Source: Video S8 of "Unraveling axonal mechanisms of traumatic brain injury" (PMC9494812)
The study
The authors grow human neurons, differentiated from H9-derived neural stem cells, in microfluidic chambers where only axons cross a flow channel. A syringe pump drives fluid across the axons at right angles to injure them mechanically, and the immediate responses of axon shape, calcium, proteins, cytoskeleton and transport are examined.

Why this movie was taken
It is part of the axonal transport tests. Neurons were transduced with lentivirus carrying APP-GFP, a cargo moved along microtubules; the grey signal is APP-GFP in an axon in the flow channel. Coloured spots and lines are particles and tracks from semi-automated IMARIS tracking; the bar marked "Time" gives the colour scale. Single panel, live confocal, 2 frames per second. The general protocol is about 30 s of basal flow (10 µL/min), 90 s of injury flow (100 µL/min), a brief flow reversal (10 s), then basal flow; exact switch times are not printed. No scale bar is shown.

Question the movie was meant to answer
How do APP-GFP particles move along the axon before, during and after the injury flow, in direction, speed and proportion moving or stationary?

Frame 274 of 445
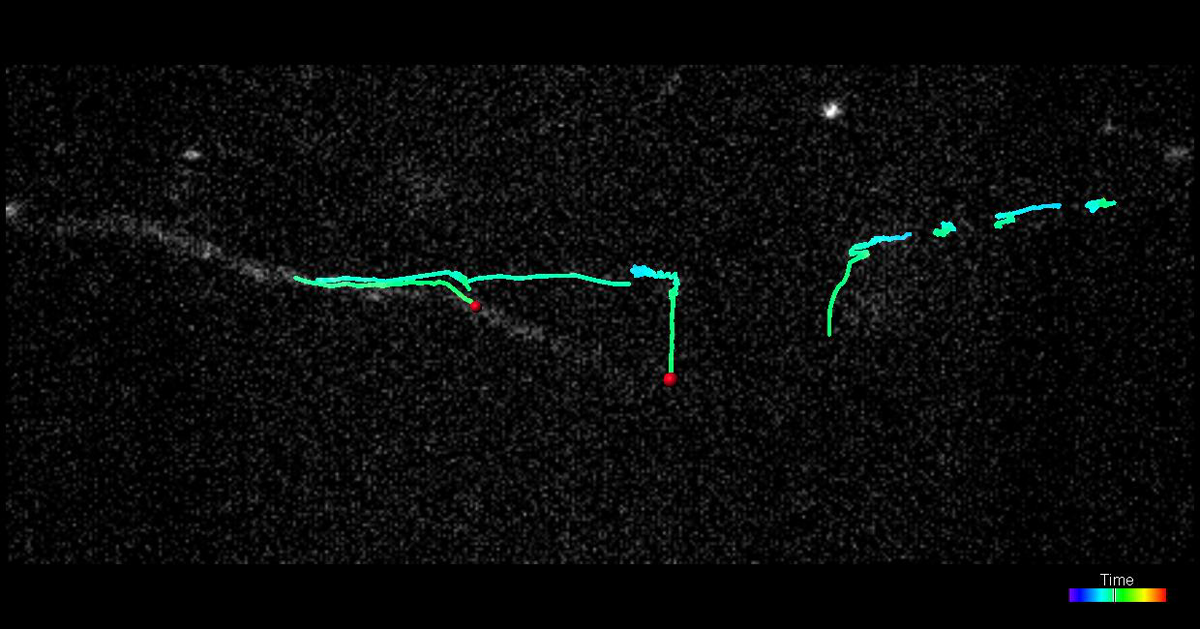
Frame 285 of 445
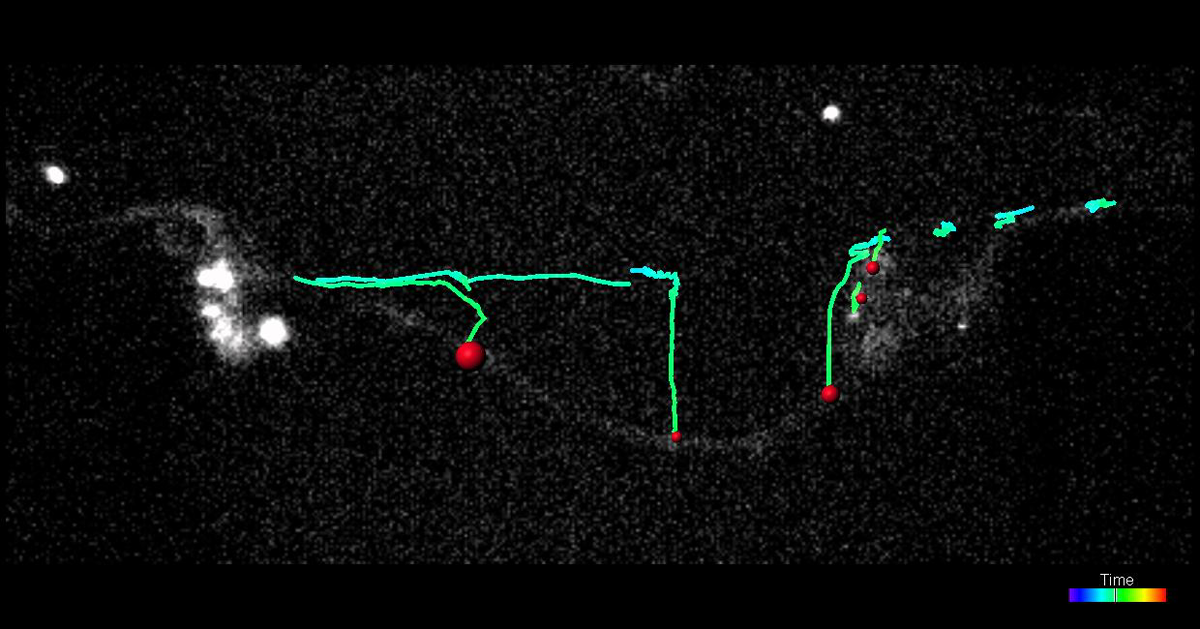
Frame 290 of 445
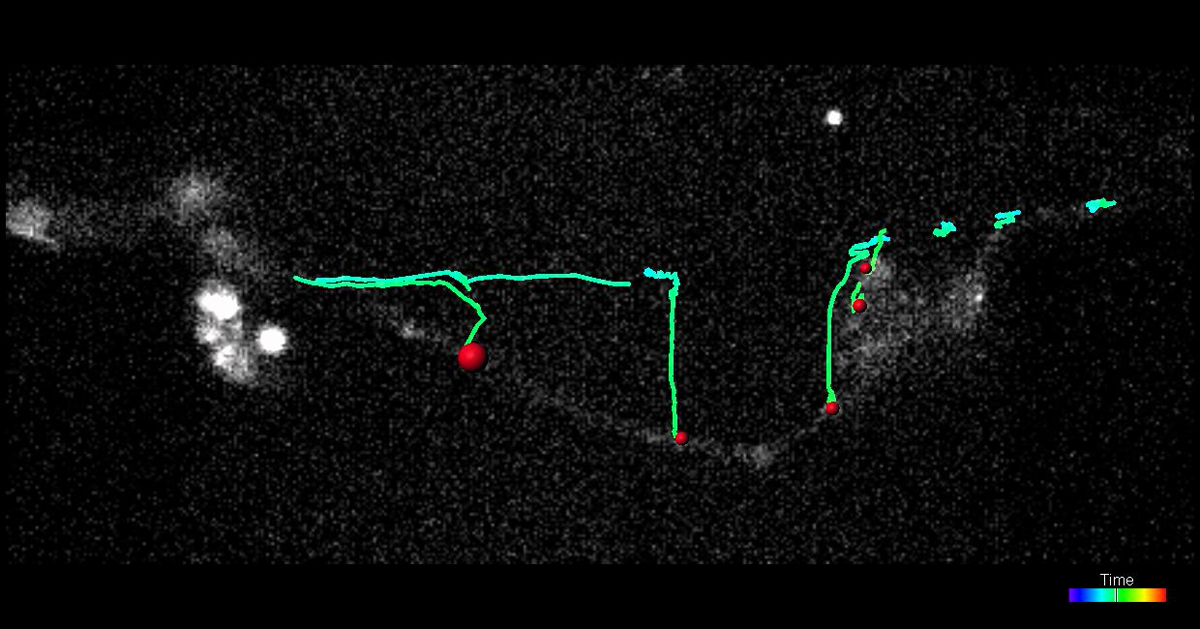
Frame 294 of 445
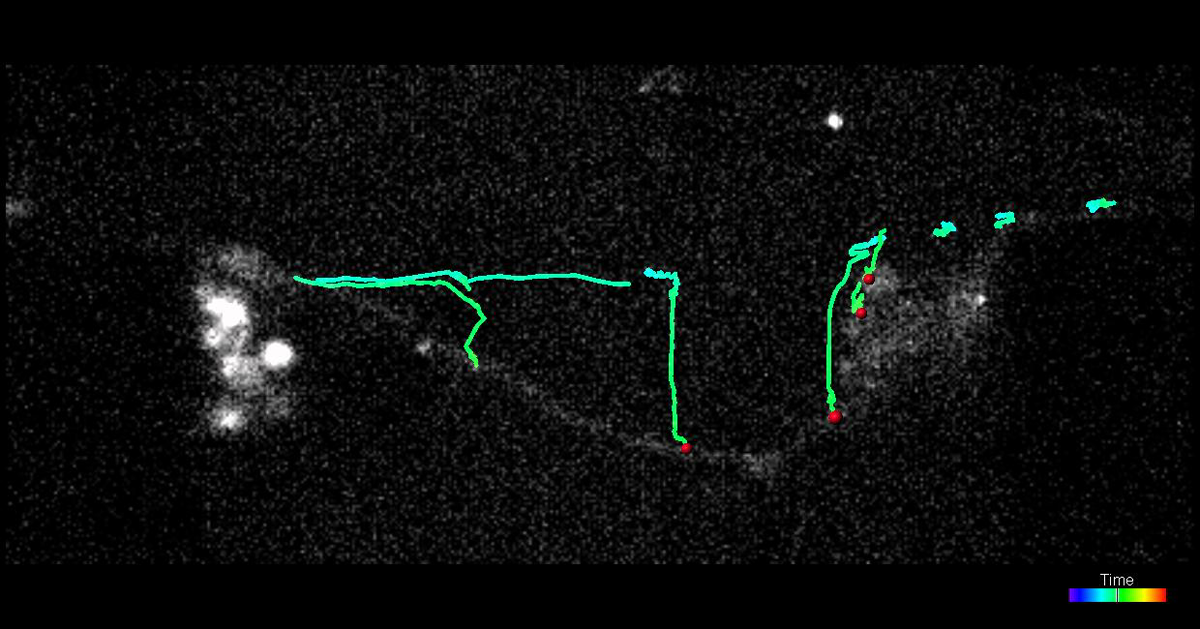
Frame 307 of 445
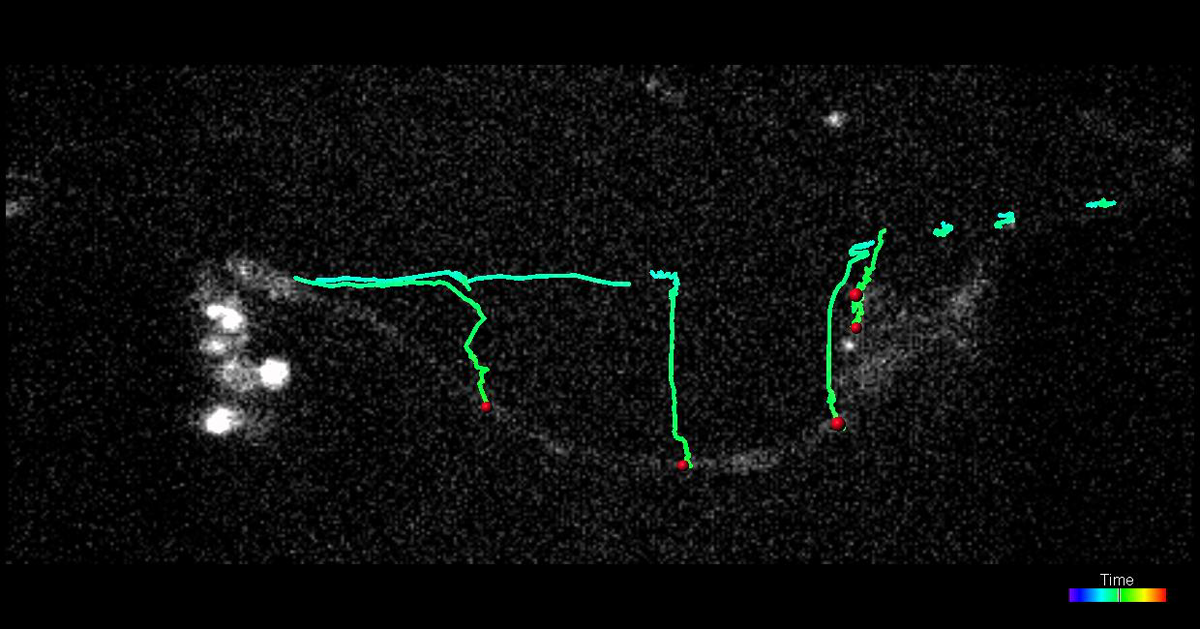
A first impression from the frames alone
Spacing between vesicles does not grow while the axon bows, so this shaft segment is probably not stretched. Seen: the bow becomes deep within about 10 s. Read by eye from the contact sheets, the paused punctum or merged runner stays about the same distance along the shaft from the mid-shaft vesicle before and after. The distance from mid-shaft vesicle to leading vesicle shrinks somewhat rather than growing. A loop of this depth between these ends would need very roughly a fifth more contour. Inference: the extra length was fed in from outside the marked segment, or only the outer limbs stretched. Paused cargo then acts as a built-in strain gauge, which could separate bending injury from stretch injury in this flow model. The notes left stretch and slack open.

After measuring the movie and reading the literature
Bowed axon's middle shows no lasting lengthening
In three filmed human axons bent by fluid flow, marks on the middle stretch ended up no farther apart in the image, although two showed brief or uncertain rises and hidden tilt could mask some stretch.

Missing tests first: there are no z data, no mark on this axon was seen crossing a channel wall (outer kymographs unreadable), and the identity of the paused punctum could not be proven at f270-302.

When flow bows this axon, its visible contour between the walls grows by 16-22%, mostly at f264-306. The reader's claim is that cargo in the middle does not spread apart. At the endpoints this holds: the paused punctum and mid-shaft vesicle are 209-213 px apart before and 208-214 px after. Both shift about 55 px along the arc and then stay put. The added contour lies outside them, left limb about 250 to 305 px and right limb about 150-170 to 265 px, though debris beside both limbs makes these the least certain lengths.

During the bow the spacing is not flat. It rises about 8% by chord (13% by a wobblier arc) at f276-300 and returns. There the tracked sphere is doubled, has just merged with a runner, and an untracked punctum lies behind it, so transient stretch and tracking fault cannot be told apart. The shrinking distance to the leader (205 to 158 px) is not strain evidence, since the leader was moving and its track is bridged at f272-281.

Two other axons were measured. In S12, with no overlay on the mitochondria, the five-mark span went from 206-208 to 197-205 px through a deep bow. It was not rigid: one segment fell 17%, others rose, and without the doubtful last mark the span fell 8%. That speaks against stretch in projection, but also shows that tilt, slack or contraction is at work. In S10, mid-shaft spacing varied by up to 8% and ended within about 4%, and the span to the far limb grew about 7%. S11 was not testable.

So, seen: in 3 of 3 axons the mid-shaft did not end clearly longer in projection; in 2 of 3 it rose by up to 8% on the way. Untested: whether the extra length was fed in or came from stretched limbs, and true 3D strain. The built-in strain gauge idea is workable only with verified docked marks.

The source paper, in the parts read, does not measure this; Fig. 7A shows the vertical drops as transport, with x displacement alone counted. The nearest opened paper finds whole-axon strain below substrate strain. The remaining novelty is segment-level spacing in flow-bowed axons, here on three axons.

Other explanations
The probabilities below overlap; several can act together.
1. Stretch hidden by projection: 30% as a material contributor. For: S12 B-C shortens 17% and right-limb marks blur after f270; main shaft dims near the apex at f262-280. Against: S12 marks are in focus in several bow frames, though the shaft between them may still sag.
2. Real transient mid-shaft stretch with recoil: 30%. For: +8% chord at the steepest bowing in main, and a similar small rise in S10. Against: identity is doubtful in exactly those main-movie frames; A-D in S12 shows no rise.
3. Tracking fault (swap, merged runner, gap bridge) as the main cause of the constant endpoint in this movie: 20%. For: checks. Against: S12 has no overlay and also shows no lengthening.
4. Motor movement cancelling stretch: 10%. Likely for the leader; unlikely for the paused punctum and mid vesicle, which shift by about +55 px each and then stay put.
5. True axial shortening near the apex: 10%. Main M-L about -20%, S12 B-C -17%; confounded by motors in one and z in the other.

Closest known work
PMC6811664 (passages opened), the nearest opened: measures whole-axon strain (L_max-L0)/L0 and finds it below substrate strain because attachment is not rigid. Same: applied deformation is not passed on fully. Different: uniaxial stretch of a membrane, no internal marks in the passages read.
PMC8785443 (passages opened): contrasts transverse fluid loading with uniaxial stretch and models nonuniform deformation, with the axon fixed to its substrate; no free-spanning bowed axon.
PMC3823856 (abstract opening only): docked mitochondria as fiducial marks in growing Drosophila axons; same marking principle, not injury.
PMC9494812 (source): same movies, no strain measured in the parts read.
Left as new: segment-by-segment spacing of cargo or organelles in flow-bowed axons. Seven title-and-abstract searches did not return it, which is not proof of absence.

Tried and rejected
Nearest-spot linking of the leader jumped to debris spots after f280 (M-L 237-248 px); replaced by hand anchors. The value of 237 px at f268-272 in a check is one frame linked to the runner. The x=300-830 minimal-path length was unstable (666 px at f320-330); the later trace of that stretch gave 540 -> about 582 px. The straightened kymograph was too dim and masked at f270-285 to follow untracked puncta. Side-channel kymographs gave no readable slip. S11 does not test the claim. In S10 the x about 690 mark slides left after f140, so it was not used at the deepest deflection.

